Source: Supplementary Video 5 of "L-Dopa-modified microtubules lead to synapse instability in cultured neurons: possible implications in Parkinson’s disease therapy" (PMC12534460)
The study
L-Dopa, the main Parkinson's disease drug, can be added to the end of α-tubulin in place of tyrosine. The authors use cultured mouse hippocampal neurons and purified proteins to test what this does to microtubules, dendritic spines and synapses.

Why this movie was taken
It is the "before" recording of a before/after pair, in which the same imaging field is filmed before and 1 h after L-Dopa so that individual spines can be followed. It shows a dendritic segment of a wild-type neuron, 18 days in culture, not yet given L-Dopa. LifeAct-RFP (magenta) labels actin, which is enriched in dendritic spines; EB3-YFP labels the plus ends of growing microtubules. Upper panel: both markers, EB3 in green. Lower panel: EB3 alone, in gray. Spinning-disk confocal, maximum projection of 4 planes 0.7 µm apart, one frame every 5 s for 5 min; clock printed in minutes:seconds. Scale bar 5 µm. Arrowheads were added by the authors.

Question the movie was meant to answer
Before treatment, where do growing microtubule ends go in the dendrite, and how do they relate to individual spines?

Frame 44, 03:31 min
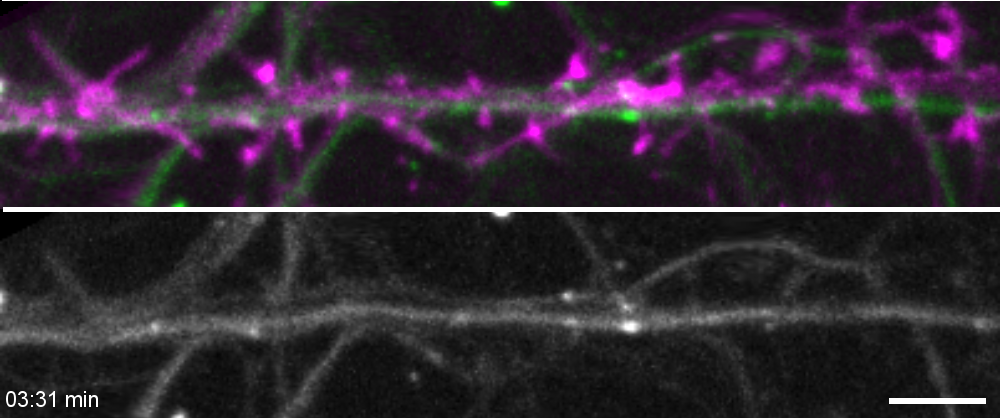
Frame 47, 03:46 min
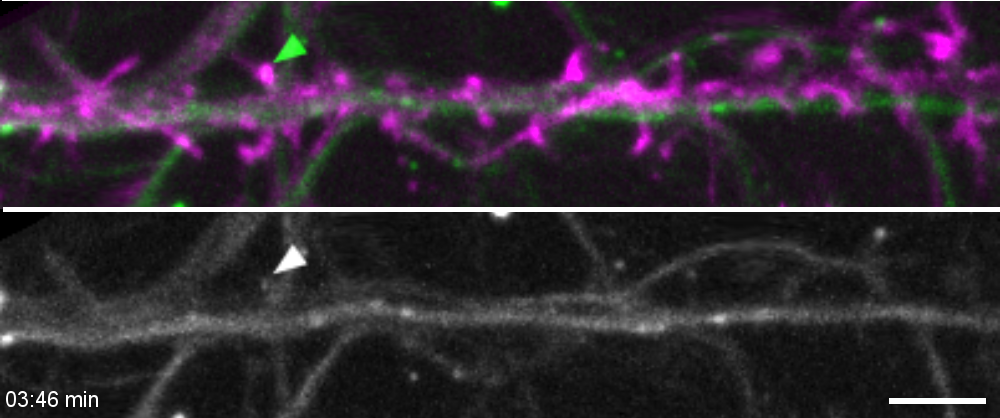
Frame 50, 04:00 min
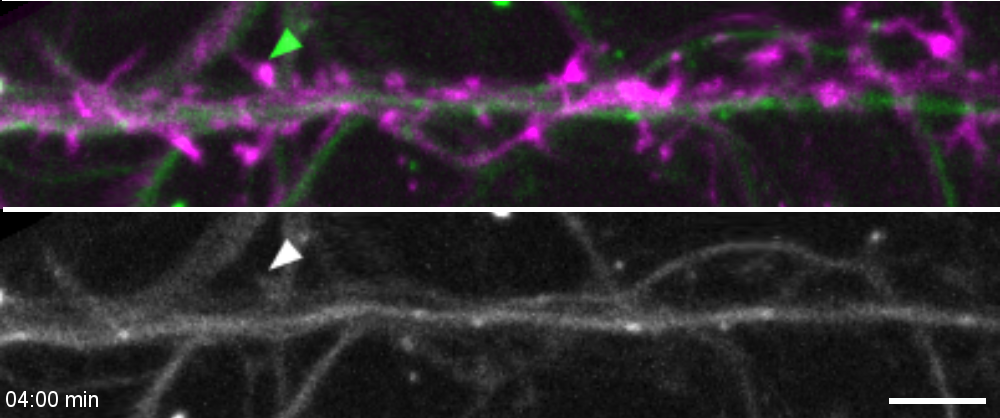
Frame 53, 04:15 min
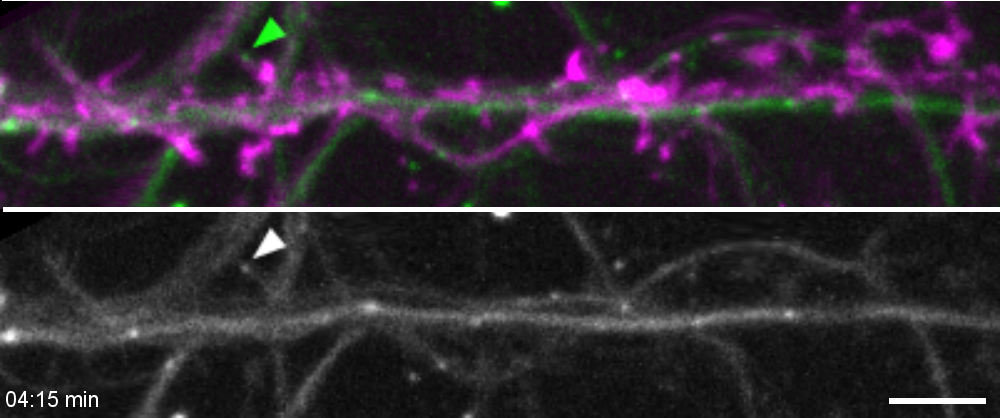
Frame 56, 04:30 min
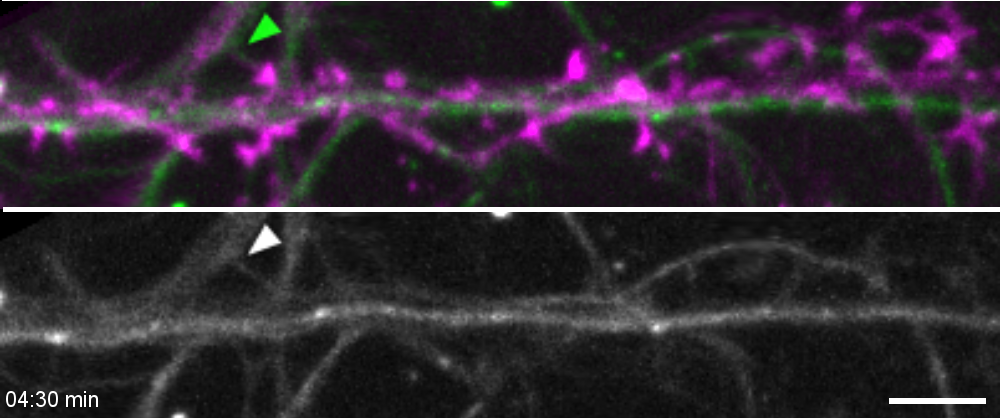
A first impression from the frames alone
Growing microtubule tip appears to cross a spine head and continue into a thin process beyond it. Seen: a small EB3 spot sits at the head's edge at 03:46, a discrete spot lies beyond the head at 04:10 and is further out at 04:15. A faint continuous EB3 line then remains along the process. Usual descriptions of entry have a tip reaching the head and retracting, so transit through or alongside a head into an extension would be unusual. Inference: a spine-tip filopodium or spinule may admit a microtubule. The signal is weak, and a fine neurite touching the head would look the same.

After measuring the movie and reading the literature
Growing microtubule tip travels past a spine head
At one spine in one untreated mouse neuron, a growing microtubule tip crossed the position of the spine head into a thin strand beyond it and a second tip appeared in the same strand, but the flattened images cannot show whether the strand belongs to the spine or is a separate fibre.

Microtubules from the dendrite shaft sometimes grow briefly into spines, and the authors count such visits. The question was whether one tip went through a spine head and out of the other side. This report rests on one spine in one movie. The deciding test, whether the strand beyond the head is continuous with it, cannot be run on projected images.

The movement is real in the pixels. After registration away from the drawn arrows, an EB3 spot lies inside the head outline at frame 47, at its border at 51 and outside at 52-53, then nearly stops by 54-57. It ends about 1 µm beyond the current LifeAct edge. The strand pixels never approach these values in frames 1-44, and two dark neighbouring boxes gave no comparable spot in 61 frames. A second spot runs along the same strand in frames 58-60, but its crossing of the head was not followed. An earlier visit, frames 4-8, stayed in the head.

The head shrank and moved about 0.5 µm toward the shaft just before the first tip arrived. Part of the distance is therefore space the head had recently filled, although the tip also goes 0.3-0.5 µm past the older border. Whether shrinkage matters is untested.

A faint EB3 line seems to appear along the strand afterwards. That is a visual judgement: my numerical comparison, on a segment overlapping the head, gave 15.9 after and 15.7 in frames 1-15.

The meaning remains open. The strand carries LifeAct from the first frame and joins head to thick branch, which fits a spine-head protrusion or tether. A weak oblique track in the neck leads into the comet, but spot detection did not isolate it. The EB3 line also points straight at the foot of an EB3-rich crossing neurite. A thin neurite above or below the head would look the same in a projection of planes 0.7 µm apart, and the 0.2 µm offset between line and strand cannot be judged because channel alignment is uncalibrated. I put an attached process at about 40% and a separate neurite or side branch at about 52%.

Of three arrowed events zoomed in other movies, one ends outside the actin head without a clear strand and two stay in neck or head.

The authors' arrowheads follow the tip to the strand's end, and Fig. 4h shows the line while labelling the spine invaded. The passages I read do not mention passage beyond a head. Related papers, read in passages, treat spine invasion and spine-head protrusions separately; this limited search cannot establish priority. Unprojected stacks with a membrane label would settle it.

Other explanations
1. Separate thin neurite touching or passing over/under the head, about 42%. For: EB3-rich fibres cross here; the line runs straight from the foot of the crossing neurite through the head to the strand; two tips within about 1 min in one strand fit an ordinary neurite. Against: no comet spots in the strand beyond the head in f5-44 (one 5.1 SD detection at f4 lies at 3.66 µm, at the thick-branch end); no comet seen turning from the crossing neurite into it, but an arrow hides part of that neurite.
2. Side branch of the crossing neurite, about 10%. Against new outgrowth: LifeAct strand present at f1.
3. Noise, drift, arrows or repeated frames, under 3%: same-pixel baselines, dark boxes and registration.
4. Vesicle or LifeAct bleed-through, under 5%: the head is LifeAct-bright throughout without a spot moving out of it before f47.
CAVEAT: channel registration is not calibrated. EB3 and LifeAct centres of the strand differ by about 4 px; window fits disagreed in sign and several hit their search limits.

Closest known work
Nearest opened: PMC12534460 (source; passages and Fig. 4). Same event, counted as an invasion. What is left as new is only the description that 1 tip goes on past the head outline and a second follows in the strand.
PMC9337816 (opened, passages): EB3 invasion of spines and resistance to pruning; kymographs drawn from spine base to tip of head, so growth beyond is not measured.
PMC3214068 (opened at one matched passage): invasion and NMDA-receptor-dependent enlargement; nothing beyond the head in what I read.
PMC5411814 (opened, passages): cargo enters spines along microtubules; spines and filopodia classed separately.
PMC4840984 (opened, passages): spine head protrusions reaching nearby terminals; no microtubules in the passages returned.
PMC9895827 (opened by word search): spinule review, no match for microtubule, tubulin or EB3.
PMC3656002 (abstract opening only): spine head protrusions after chemical LTP.
Memory lead, untested: 2008 work linking microtubule entry with transient spine-head protrusions; if right, it would lower novelty further.

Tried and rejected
Full-field registration was pulled by the drawn arrows; redone on x 360-800. The strand-minus-side measure gave no clear before/after EB3 rise and overlaps the moving head; reported, not relied on. Strand pivoting with the head was inconclusive because head light biases the ridge. Tracing the tip to its origin did not separate neck from crossing neurite. Channel calibration was inconsistent. Frequency of transit across movies was not measured; only 3 arrowed events were zoomed.

